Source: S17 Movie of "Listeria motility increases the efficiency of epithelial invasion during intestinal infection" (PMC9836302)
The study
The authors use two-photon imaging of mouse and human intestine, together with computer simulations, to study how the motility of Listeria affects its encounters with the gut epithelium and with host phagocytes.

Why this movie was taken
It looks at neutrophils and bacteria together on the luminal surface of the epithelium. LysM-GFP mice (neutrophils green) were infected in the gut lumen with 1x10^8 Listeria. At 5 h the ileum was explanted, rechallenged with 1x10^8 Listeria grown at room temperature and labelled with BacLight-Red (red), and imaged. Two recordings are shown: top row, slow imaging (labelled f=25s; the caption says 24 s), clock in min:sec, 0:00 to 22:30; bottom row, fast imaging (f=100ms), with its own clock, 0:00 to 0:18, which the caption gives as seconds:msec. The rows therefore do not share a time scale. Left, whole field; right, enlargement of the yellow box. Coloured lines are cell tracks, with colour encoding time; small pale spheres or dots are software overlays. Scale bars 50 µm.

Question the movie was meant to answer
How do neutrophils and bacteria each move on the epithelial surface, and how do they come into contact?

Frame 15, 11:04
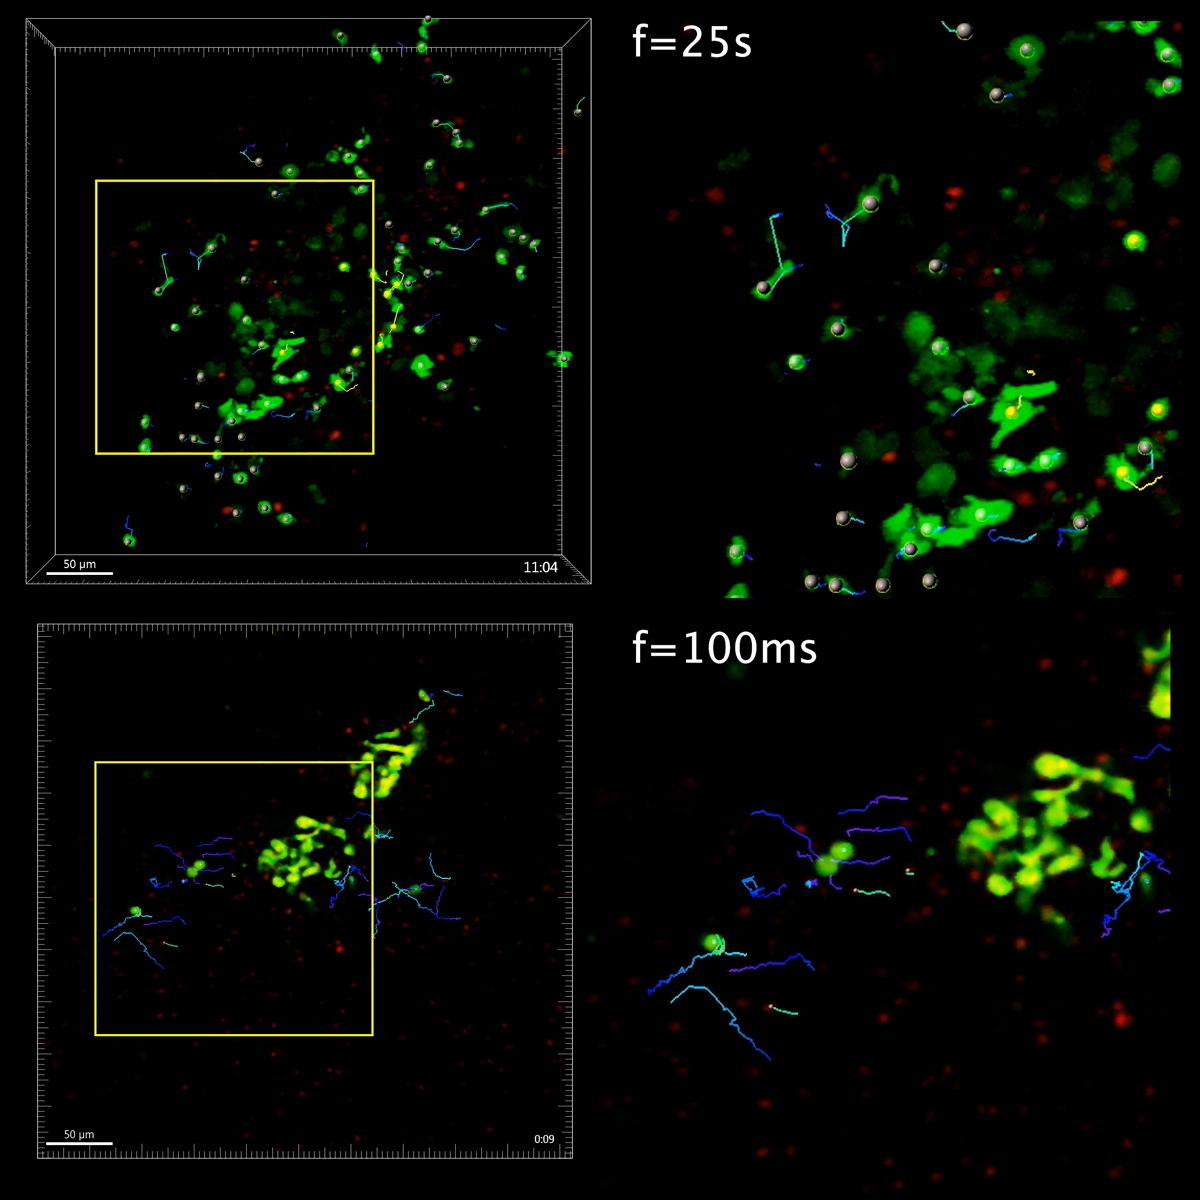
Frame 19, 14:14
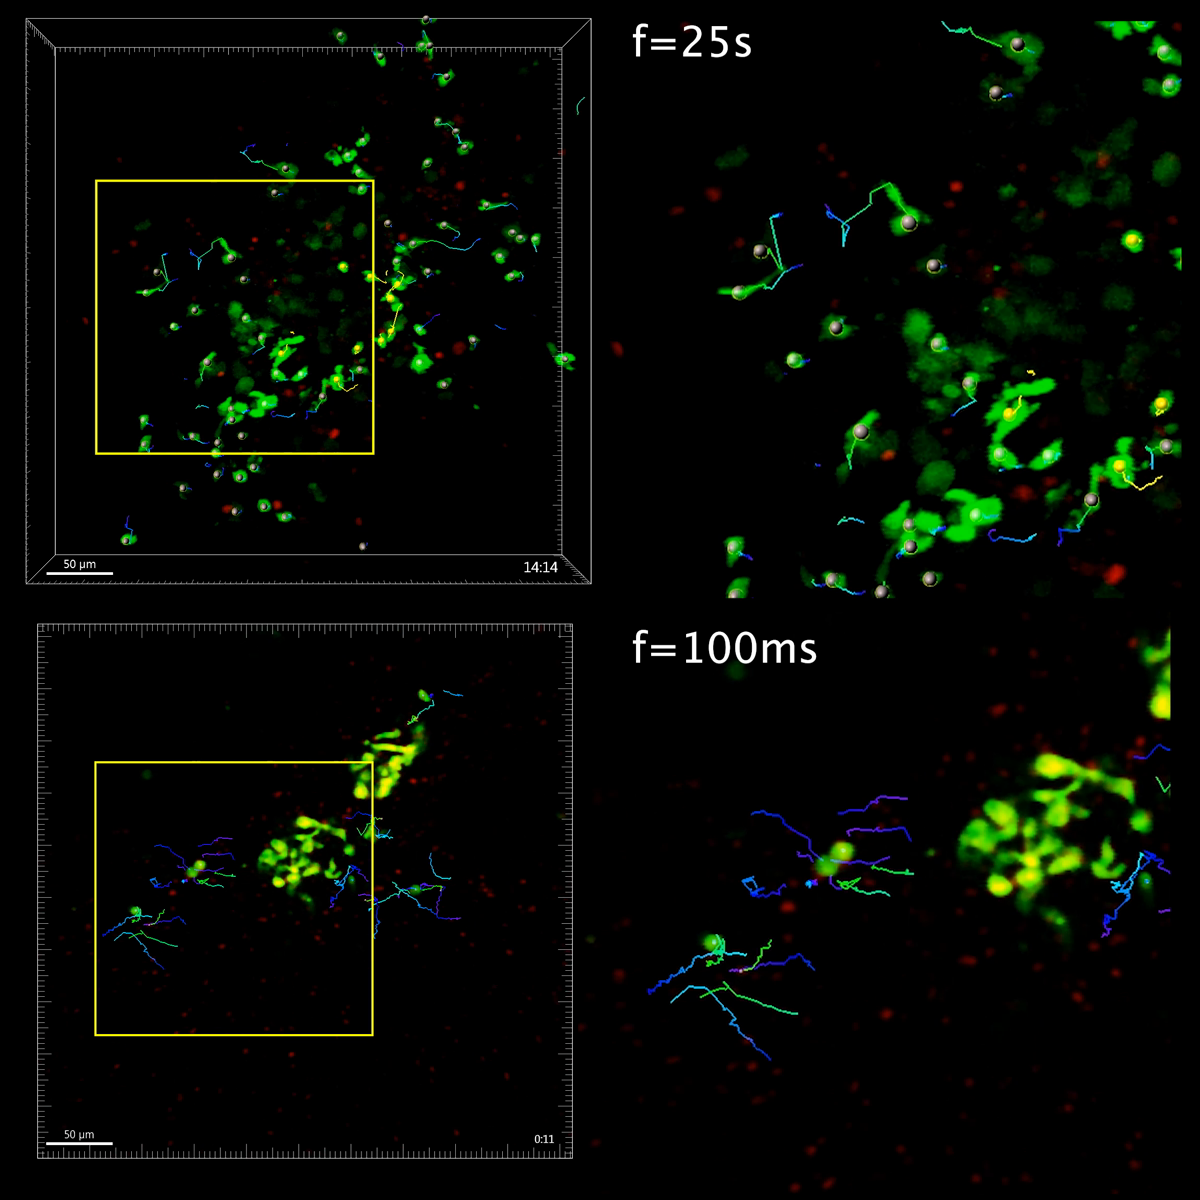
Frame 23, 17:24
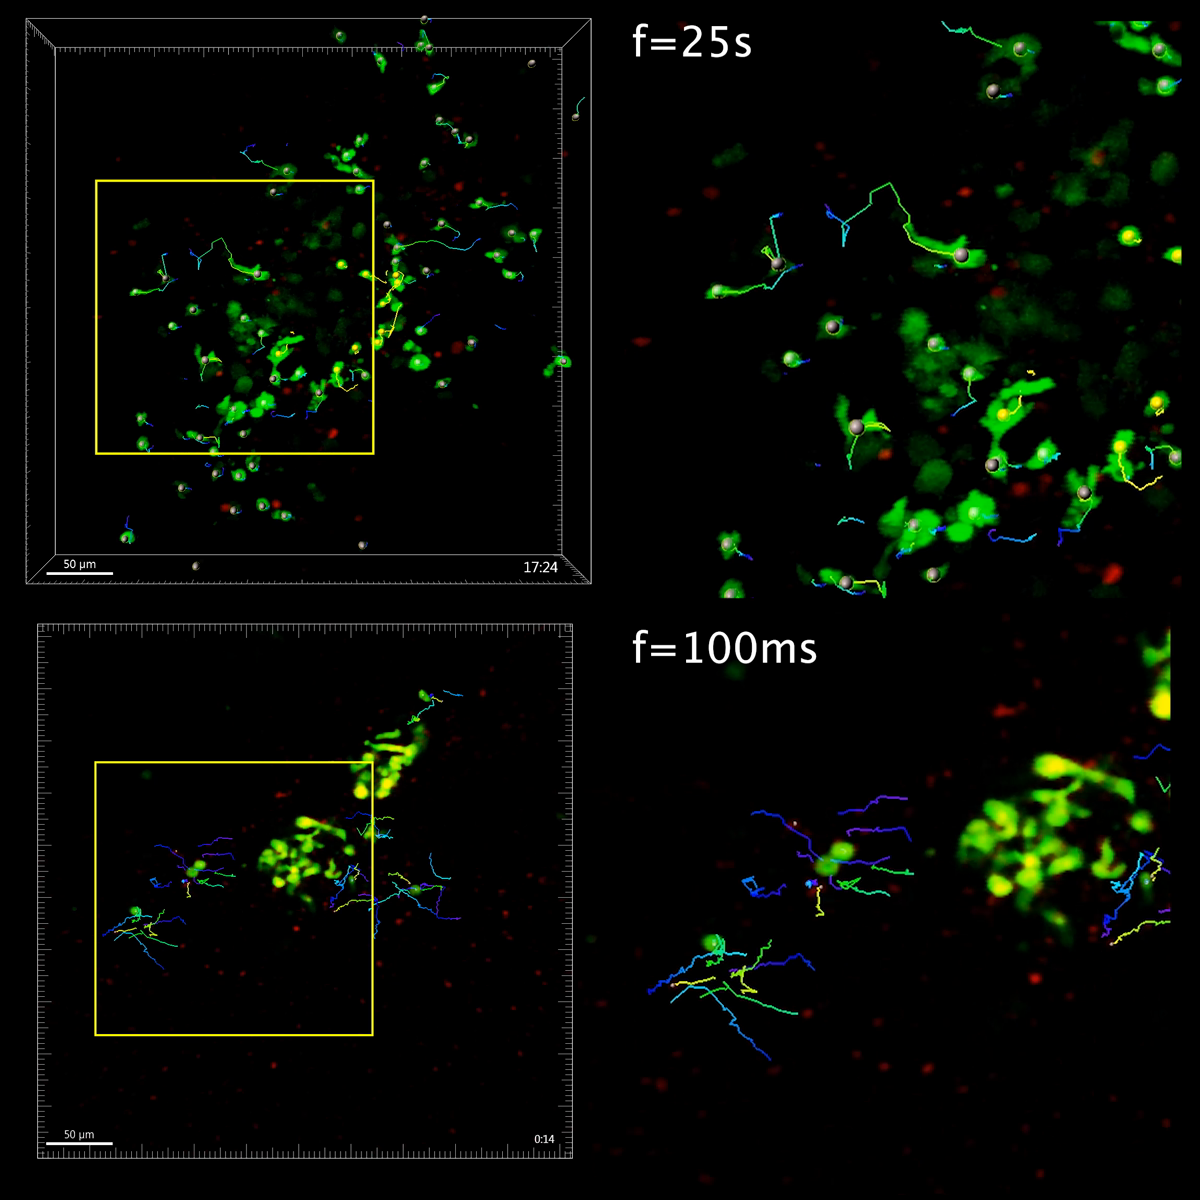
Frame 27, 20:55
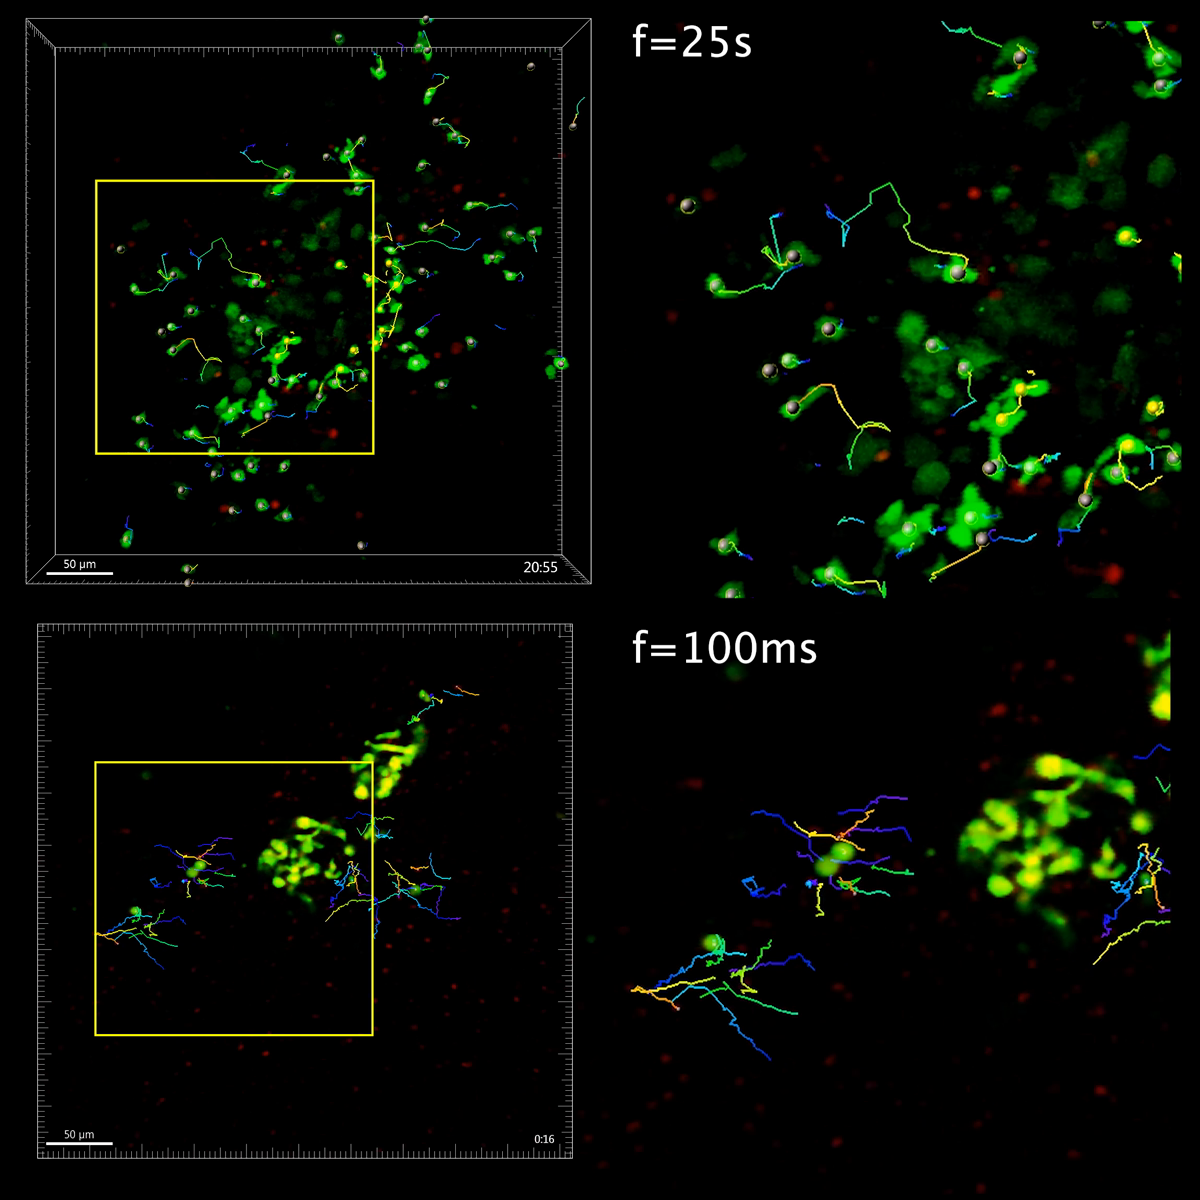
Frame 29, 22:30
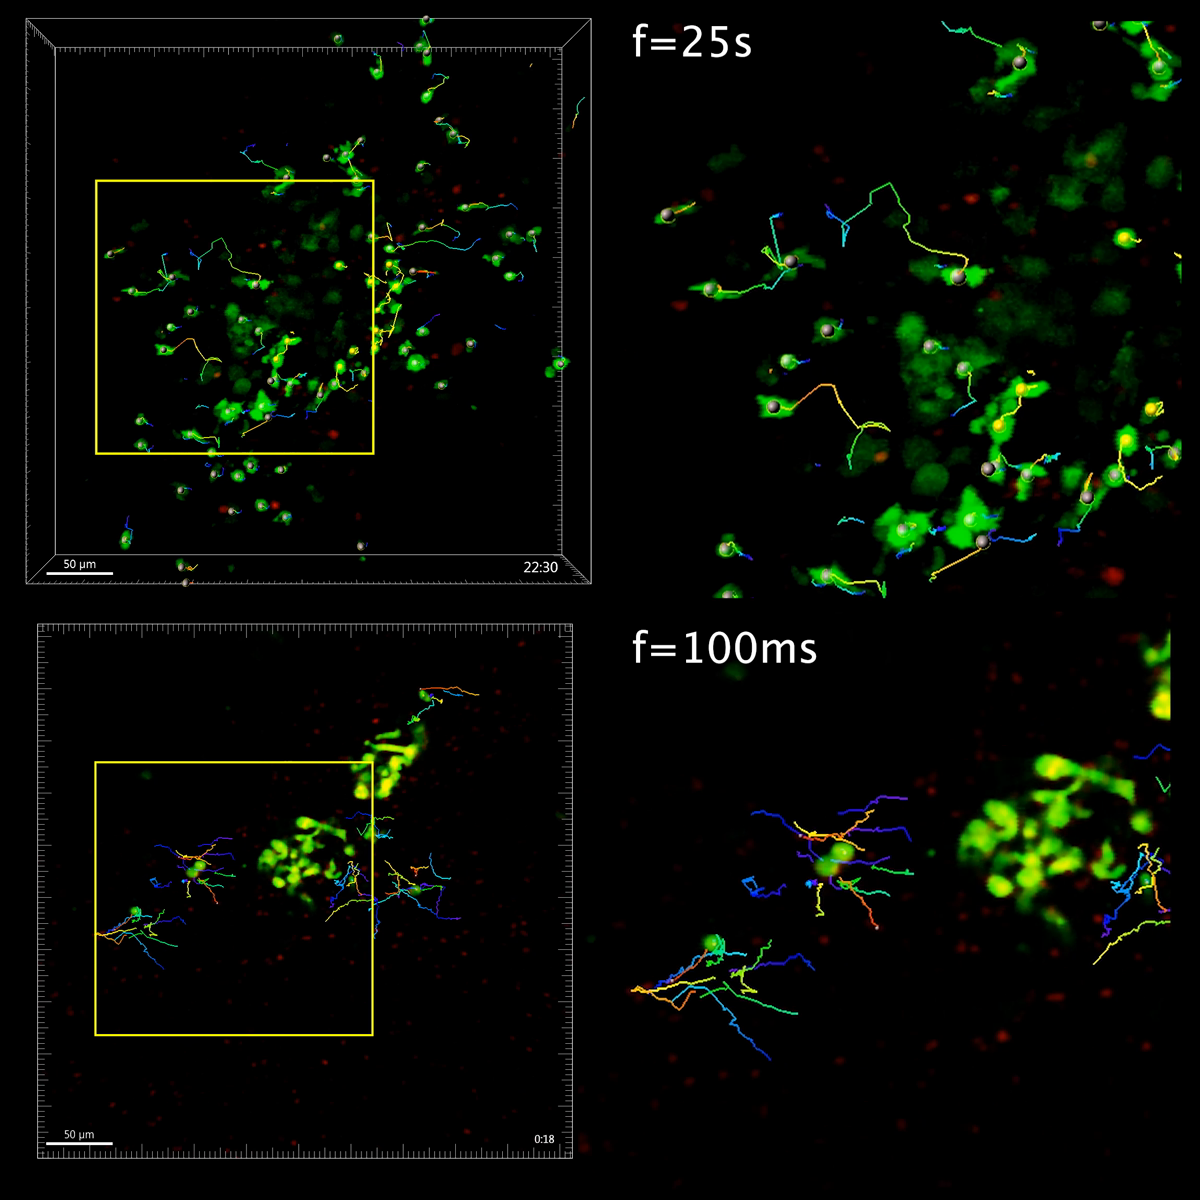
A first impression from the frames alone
A neutrophil visits, arcs over and then abandons a bacterial signal. The neutrophil passes the spot, bends back over it by 16:37, withdraws by 17:24 and crawls about 30 µm away by 20:55, leaving the spot behind. A return followed by departure looks like inspection without uptake. The spot may already be inside the dim phagocyte, at another depth, non-opsonised or debris. It could show that neutrophils do not take cargo another cell already holds.

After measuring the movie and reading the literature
Neutrophil brushes a bacterial speck, then leaves
On infected mouse gut, one crawling neutrophil sent one of its two arms around a dim cell until the arm met the edge of a stuck red speck in the flat image, then pulled it back and left by its other arm; one such brush among 18 specks is no more than chance would give.

Untested or negative first. Contact with the spot is no more frequent than chance. Whether neutrophil and spot truly touched in depth, whether the spot was inside the dim cell, and what either one is, cannot be tested on this flat rendering.

What is seen is one event. A neutrophil appears at the lower left of a broad dim green cell (frames 14-15) and crawls round its left and top border. By 16:37 (frame 22) it has two fronts. One bends down the dim cell's right border until it lies against the red spot; the other points away. By 17:24 the first is gone, and the cell leaves by the second, 30 µm off by 20:55. It had not passed the spot earlier and never covers it. The edge gap is 3.8 µm, then contact in projection, then 7 µm, and green does not rise on the spot. The spot's red and area stay level and the leaving cell carries no red.

Of 18 long-lived red objects a visit-then-leave rule flags two; one is flicker of a dim cell, so one visit is real. Shifting the same objects at random gives 0.76-0.90 visits per field, and at least one in 54-61% of trials. For this spot alone, 5-11% of shifted copies are visited, which leans the other way but was chosen after the fact. So inspection is not needed: neutrophils are known to split their front at obstacles and retract one branch (PMC10150694), and this path follows the dim cell's outline. The support from reversals in movies without labelled bacteria is weak (1 of 21 to 25 of 130 turn pairs in S11, 1 of 45 in S16).

On depth the evidence is mixed. The dim cell's green fades almost fivefold and half recovers while the red changes little, as if they lay at different depths. But red and green within the spot vary together (r = 0.71) and a neighbouring dim cell fades with almost no recovery.

The paper does not describe the event. S8E shows chosen phagocytosis examples; Fig 5D says bacteria collide with neutrophils and move past; S9 and S10 show neutrophil motility only. Neither other movie opened can test a repeat.

My reading: exploratory crawling with an incidental touch. That neutrophils ignore cargo another cell holds is a hypothesis that this movie neither supports nor refutes. Next step: count all contacts with still red objects in the full 24 s volumes, with side views and matched random targets.

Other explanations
1. Separation in depth, so no true contact (can coexist with the best explanation; about 30% likely to hold). For: flat view; the dim cell's green falls from 103 to 22 and recovers to about 50 while the spot's red changes little. Against: within the spot red and green rise and fall together (r = 0.71; red 92-115, green 14-107), which may also be bleed-through or masking; a neighbouring round dim cell fades from 127 to 73 with almost no recovery, so the fading is not one common axial shift.

2. Touch and refusal of cargo already inside the dim cell (about 8%). For: spot overlaps or abuts the dim cell from first to last frame and moves with it; green on it was 102-108 in frames 1-2 and returned to 58 by frame 29. Against: in frames 8-21 it lies at the cell's edge with ring green of 3-19; phagocyte identity unproved; 1 event, chance not beaten.

3. Touch and failure to engulf a free, stuck or unopsonised bacterium, clump or debris (about 20%). For: immobile for 22.5 min; bigger than one bacterium, though blur may explain that. Against: cannot be told from chance contact.

4. Red autofluorescence. No unlabelled control for red in the movies opened; not excluded.

5. Uptake of a piece too small to see. Against: red of the spot unchanged, none in the leaving cell; 48 s sampling limits this.

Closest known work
Nearest: PMC10150694 (passages opened): neutrophils split into competing fronts at obstacles and retract one; its experiments use HL60 cells in forked channels and its introduction cites in vivo cases. Same: two fronts, one retracts. Different: no microbe. Left as new: only that the losing front here touched a red spot, in 1 event.
PMC9836302 (source, opened): bacteria collide with neutrophils and move on. Same: contact without capture. Different: there the bacterium leaves, here the neutrophil.
PMC7289964 (passages opened): zebrafish review, conidia handed from neutrophils to macrophages at contact. Same: one phagocyte meets another's cargo. Different: transfer happens.
PMC6746390 (abstract only): conidial shuttling. PMC12088397, PMC10553818 (abstracts only): pseudopod splitting and exploratory pseudopods.
PMC6010348 was opened with search words that found nothing, so it is not used. No paper found on neutrophils refusing cargo held by another cell; the search was short.

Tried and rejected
Uptake of red by the neutrophil: none seen. A second faint red spot at the dim cell's notch, crossed in frames 19-24: overlay hides it afterwards, unreadable. Sideways drift: at most 0.4 px per frame. Bleaching alone for the dim cell's fading: its green partly recovers. Earlier random-point null (1.5% of the field, 3.3% lower left) used 22 objects including 4 overlays; replaced by the matched null in a check. Second flagged visit near (1104,166): dim green flicker, not a crawling neutrophil. Reversal counts (main 19 of 59, S11 25 of 130, S16 1 of 45; S11 strict 1 of 21) suffer from merging cells and had no confirmed positive control, so they carry little weight. A check returned no output and is not used.

